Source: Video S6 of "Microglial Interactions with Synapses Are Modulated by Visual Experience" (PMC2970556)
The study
The authors use electron microscopy and two-photon imaging in living mice to examine microglia, the brain's immune cells, and nearby synaptic structures in the primary visual cortex of juvenile mice under normal or altered visual experience.

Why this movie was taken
It is the light re-exposure example in a set of three; the companions show normal visual experience and dark adaptation alone. Juvenile CX3CR1-GFP/Thy1-YFP mice were kept in complete darkness for 6–8 days, then returned to a 12-h light/dark cycle for 2 days, and imaged under anaesthesia through a thinned skull. Microglia (GFP) are displayed in yellow; YFP-labelled layer V neurons, here dendrites and dendritic spines, in green. Single panel at one depth, about 50 µm below the pial surface (layers I/II). One image every 5 min; 6 frames, with printed clock from 0 to 25 min (the caption says 30 min). No scale bar is visible.

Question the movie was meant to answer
What do microglia look like in this condition, and how, if at all, do their processes move over the imaging period relative to neuronal structures?

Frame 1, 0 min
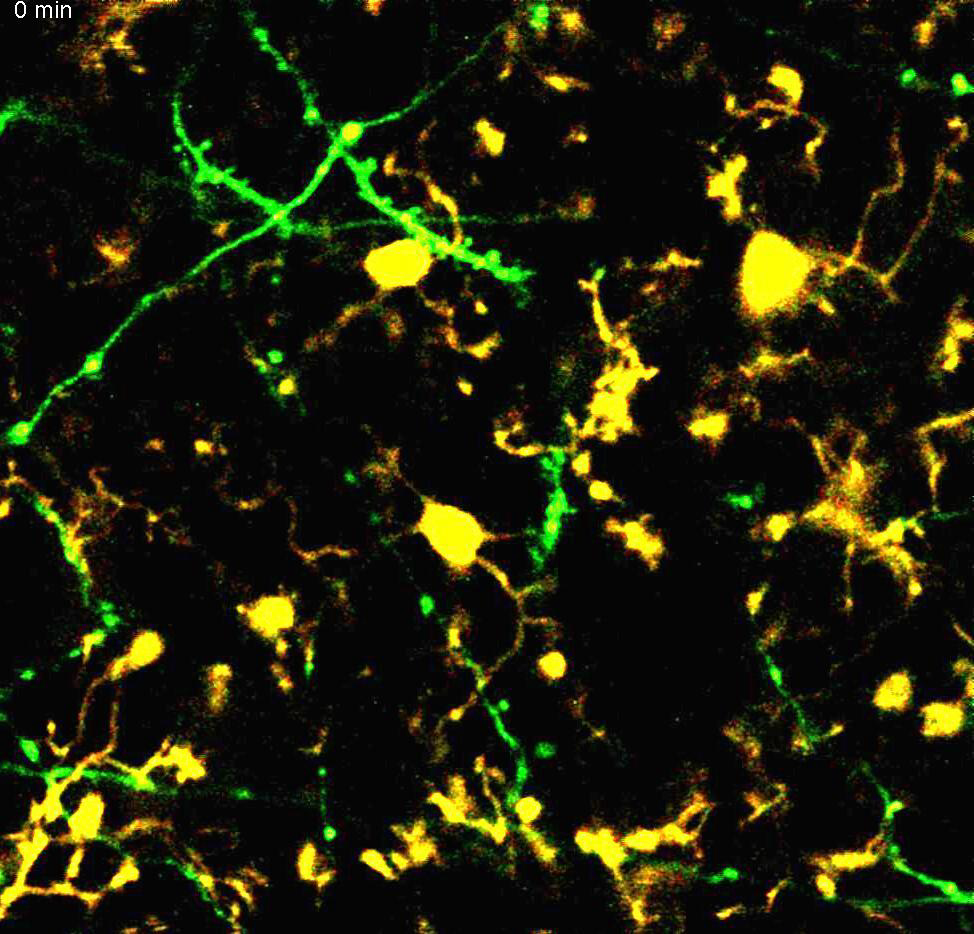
Microglia survey the cortical neuropil here, each cell from a soma that usually stays put while its processes extend and retract over minutes. In other work this baseline movement is driven by actin and set by the membrane potential that THIK-1 potassium channels maintain (PMC5783715). ATP acting on P2Y12 steers processes toward targets, but losing P2Y12 leaves baseline motility in mouse visual cortex unchanged (PMC4786684). The YFP-labelled neurons contribute layer V dendrites reaching up into layers I/II, where protruding spines receive most of their excitatory input. Returning light after 6–8 days of darkness restores visually driven activity, and the experiment asks how microglia behave near synapses two days into that change.

At the start, the GFP-labelled microglia are ramified rather than amoeboid: several compact somata give off thin, branching processes. Many processes carry thick, irregular or club-shaped ends, including bulbs on slender stalks that belong to a cell at the edge of the field. These could be expanded tips or phagocytic pouches, although isolated blobs may simply be processes or somata crossing this single plane. One soma lies against a spiny dendrite, and several processes meet dendrites or thin, beaded neurites. Beside the central cell, a large bulb sits next to a thin process that ends on a YFP-labelled punctum. Microglia are therefore within reach of synapses, but light microscopy cannot prove membrane contact, and only a few neurons are labelled, so most nearby synapses are unseen. One frame cannot reveal motility.

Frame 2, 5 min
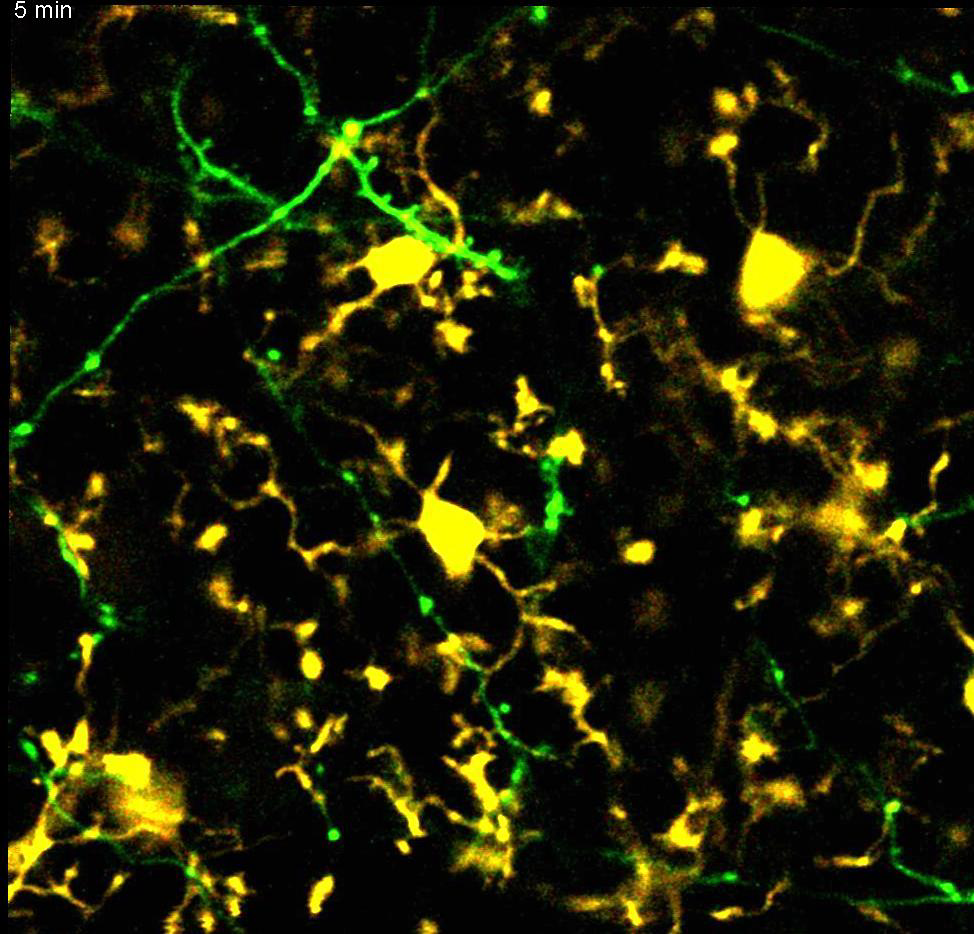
The microglia look extensively rearranged around an almost fixed neuronal scaffold, but process motility is probably not the whole reason. The three clearest somata and the spiny dendrite hold their places, while only about 28% of the area occupied by microglia at either time is shared between the two. In the companion movies of normal vision and dark adaptation, about 60% is shared over the same 5 min.

The central cell bears a new short, blunt projection and a fuller branch on its left. The thick clump above the short dendrite segment is gone, leaving a thinner beaded process, while a bulbous ending now sits at that segment's upper tip. The edge cell's stalked bulbs and the large bulb near the YFP punctum have vanished, and a blurred, soma-like body has appeared beside the edge cell's branches.

Microglial processes in mouse cortex extend and retract at about 1.5 µm per minute (PMC4717304), so single tips could move several micrometres in this time. However, the blurred body, the weaker YFP neurite beside it and the scale of change in every region suggest a shift to a slightly different depth. A 0 min image that does not directly precede this one is another possibility. The vanished bulbs are therefore weak evidence for retraction. Spine loss or engulfment is not evident.

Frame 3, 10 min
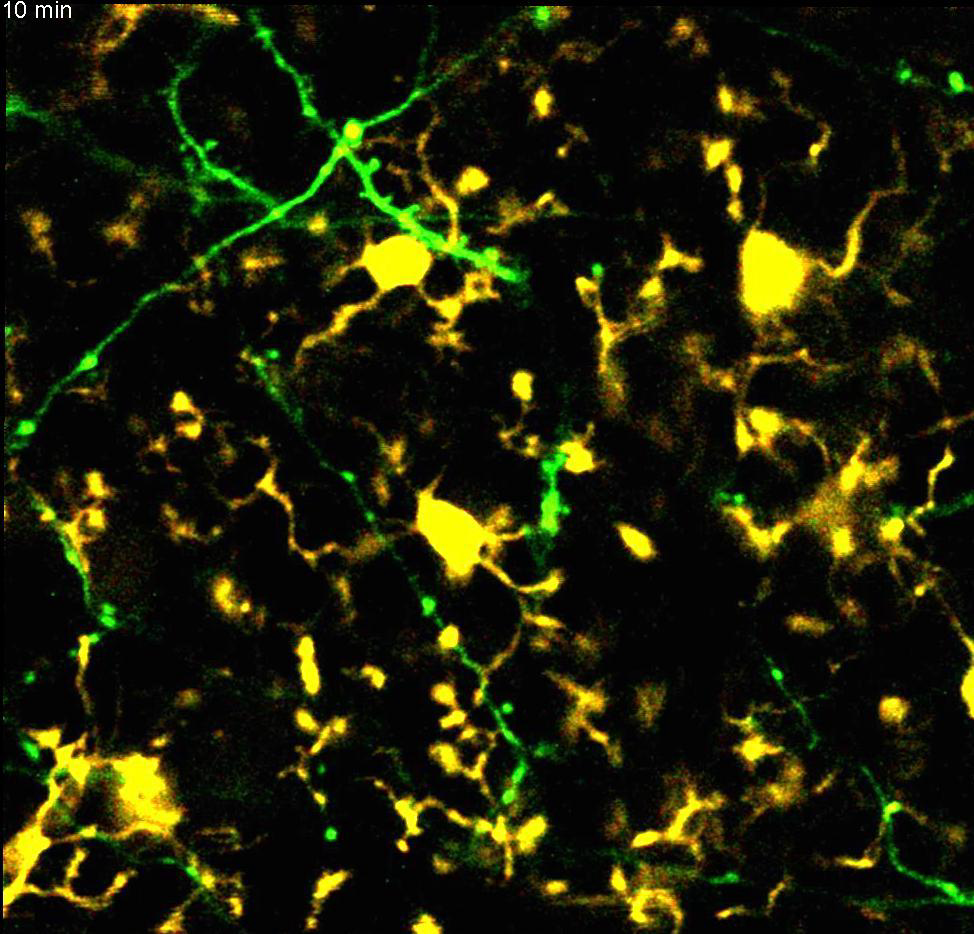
The microglia keep reshaping their processes without moving their somata, and extension and retraction occur side by side within the same cell. The central cell's blunt projection has shrunk, while one of its lower branches has thickened into a hook with a swollen tip. Below it, the heavy microglial clump beside the YFP-labelled neurite has given way to separate bulbs and thin links, leaving that stretch less covered. The upper cell's separate clumps now form a loop just under the spiny dendrite.

Contacts seem to differ in lifetime: the bulbous ending at the tip of the short dendrite segment remains, slightly reshaped, so it has been apposed for at least 5 min. Local actin assembly and disassembly probably drive these changes, although some bulbs may be processes crossing the focal plane. The loops could be phagocytic cups or simply curled processes. The prominent spines persist, so the frames give no sign of spine removal.

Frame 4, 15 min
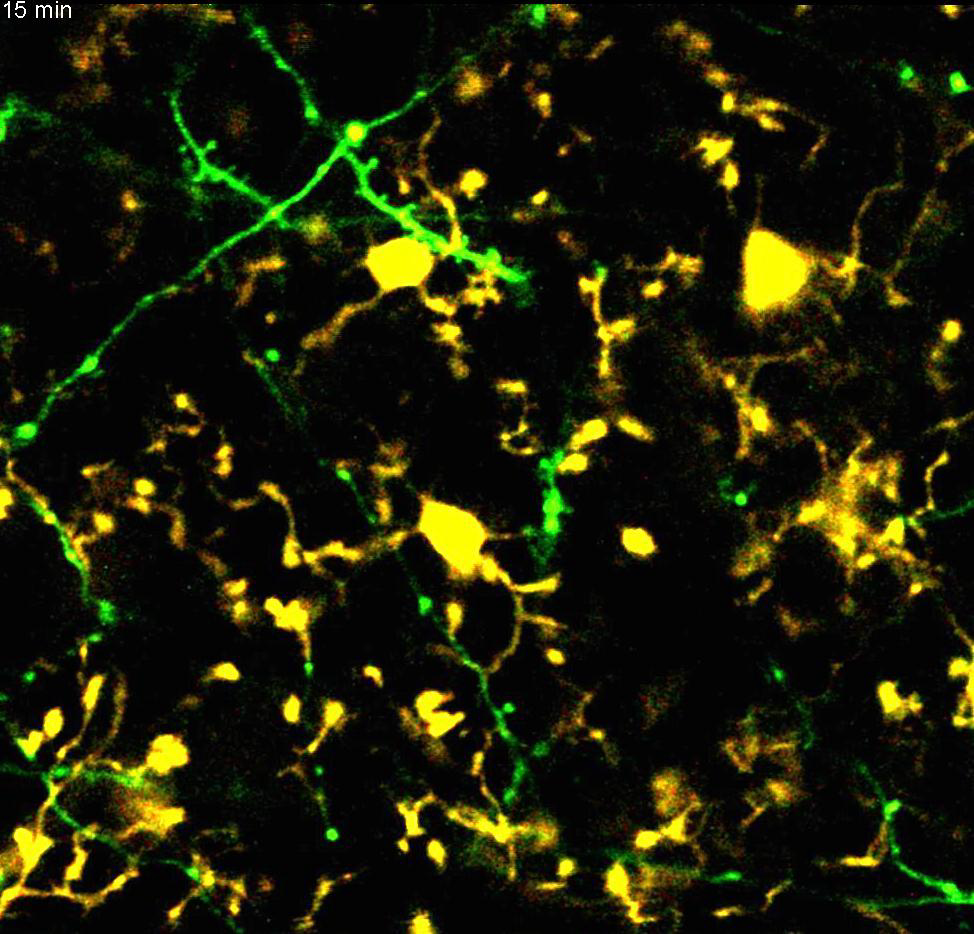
The microglia keep redistributing swellings along their processes while their clearest somata stay put. The central cell's leftward branch has thickened and now carries a bulge at its bend, and its hooked lower branch has straightened. Local actin assembly and cytoplasm moving into the process could produce such swellings. Below that leftward branch, the rod-like piece that covered the YFP-labelled punctum at 10 min has given way to a lobed bulb whose thin stalk ends on the punctum. A large bulb lay at nearly this place at 0 min, so the site may be revisited, or the plane may again pass through the same process.

The bulb at the tip of the short dendrite segment is now two bulbs, one still against the tip, so that apposition has lasted at least 10 min. The loop under the spiny dendrite has broken into small lobes while nearby spines remain, which fits a briefly curled process better than spine engulfment.

Stalked bulbs have returned on the edge cell, close to where they stood at 0 min. The blurred soma-like body beside them fades at the same time and a YFP neurite seen at 0 min becomes visible again. Microglia and neuron changing together points to a depth shift in this area rather than to bulbs regrowing.

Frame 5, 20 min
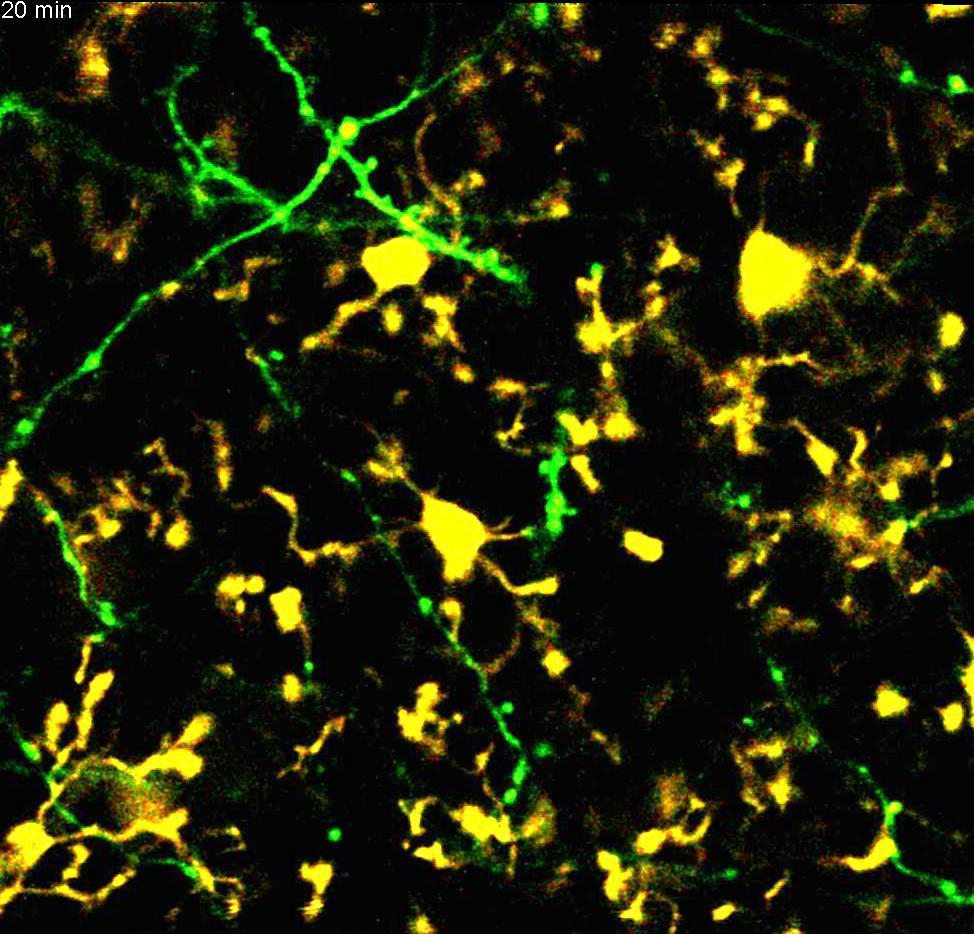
The microglia are now withdrawing from some neuronal sites while holding or building contacts at others. Under the far end of the spiny dendrite, the upper cell's small lobes have cleared and the process crossing it has dimmed, yet the dendrite and its visible spines remain, further weakening an engulfment reading there.

Elsewhere, the lobed bulb has compacted but its stalk still meets the YFP punctum, so that apposition has lasted at least 5 min. Bulbous endings at the short dendrite segment have rearranged without leaving, about 15 min after the first appeared. Above that segment, the slender process has gained a broad swelling, so microglial material is building up where the clump stood at 0 min. Beside a beaded neurite, a thin process has thickened into a club almost three times its area at 15 min, a shape it also had at 0 min.

The central cell's leftward branch has thinned while a branched process above it has become prominent, probably reflecting local actin turnover and cytoplasm redistribution. However, the neurite crossing that branch is also more continuous, so a slight focal shift may contribute. The clearest somata remain in place.

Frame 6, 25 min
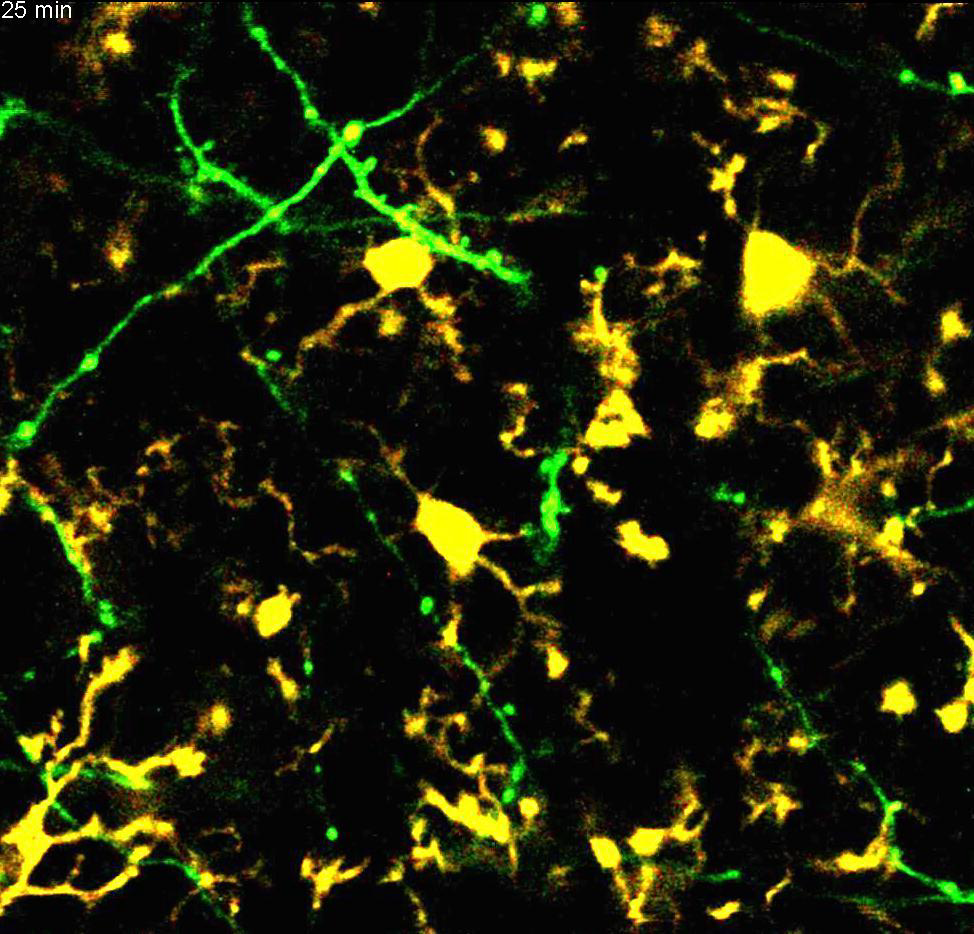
The microglial arbors have come back close to their 0 min arrangement while the neuronal scaffold stays largely stable. A broad mass again fills the space above the short dendrite segment, with a triangular body containing a small gap at its lower end and a small bulb still near the dendrite tip. No YFP is visible in the gap, which could be a space between merged swellings, a curled process or a phagocytic cup. About half of the microglial area at either time is shared between this image and the one at 0 min, as much as between images 5 min apart since 5 min.

The lobed bulb has shifted and grown small projections, and its stalk has faded to a trace above the YFP punctum. The punctum persists, so this apparent contact probably loosened without removing its target, although the stalk may have thinned or left the plane. The club still meets its beaded neurite, and the edge cell has thick, continuous branches while the blurred body beside it has faded further.

Microglia might revisit preferred sites, but so many separate sites reverting together fits a plane returning to its earlier depth better, or a 0 min image that belongs next to this one in time. Prominent spines and the clearest somata persist, and engulfment is not demonstrated.

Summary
Microglia appear to patrol the neuropil by remodelling their processes around fixed somata, probably through actin turnover, while layer V dendrites form a comparatively stable scaffold. At 0 min the cells are ramified, and many processes carry thick, bulbous endings. Between 0 and 5 min the visible arbors change abruptly: only about 28% of the microglial area is shared, and the clump above the short dendrite segment and the stalked bulbs of the edge cell disappear. From 5 min on, change is steadier, with 45–49% shared from one image to the next. Loops and bulbs form, break up and shift, including the loop under the spiny dendrite, which has cleared by 20 min without visible spine loss. Meanwhile the bulb near the YFP punctum, the stalked bulbs, the club and the mass above the short dendrite segment come back one after another.

By 25 min the microglia resemble those at 0 min as closely as images taken 5 min apart, and likeness to 0 min rises at every step from 5 to 25 min. In the companion movies of normal vision and dark adaptation, likeness to the first image instead falls steadily. Depth drifting away and back is one explanation, and a 0 min image out of its true place in the series is another; the movie cannot decide between them.

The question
The movie answers the question partly. Two days after light returned, the microglia are ramified with thick, bulbous processes, in every image. The best evidence for motility is the gradual reshaping from 5 to 25 min, such as the loop under the spiny dendrite and the bulbs at the short dendrite segment, while the clearest somata, dendrites and prominent spines hold their places. The largest change, from 0 to 5 min, should not be counted as motility. Some appositions with neurites change and others persist.

A single plane cannot separate all true motility from focal shift, prove membrane contact or identify phagocytic contents. No spine engulfment is evident. Microglia in both companions also move their processes around stable somata, but one field per condition, with uncertain depth here, cannot show whether light re-exposure altered shape or motility.

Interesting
1. Microglia seem to hold some sites for a long time. A process tip beside the YFP punctum above the short dendrite segment is present in all six images, and the process beside the beaded neurite stays there while it is thick at 0 min, thin from 5 to 15 min and thick again from 20 min. These could be maintained contacts; confidence is moderate for apposition and low for function. Fast z-stacks followed by correlative electron microscopy would test this.

2. Microglial material reoccupies earlier positions by 25 min at several separate sites. This could reflect repeated surveillance of preferred sites, but confidence is very low because the whole field reverts together. The original z-stacks with their acquisition times would settle whether depth or image order is responsible; drift-corrected volumes over an hour or more would then test revisiting.

3. A compact microglial body beside the central cell stays in place but is large and irregular at 0 min, about half that area at 5 min, and large again by 25 min. It follows the same return as the rest of the field, so it is probably a branch or process ending cut at different levels rather than a swelling organelle or pouch; confidence is low. Three-dimensional tracing, with a lysosomal marker such as CD68 in fixed tissue, could distinguish these.

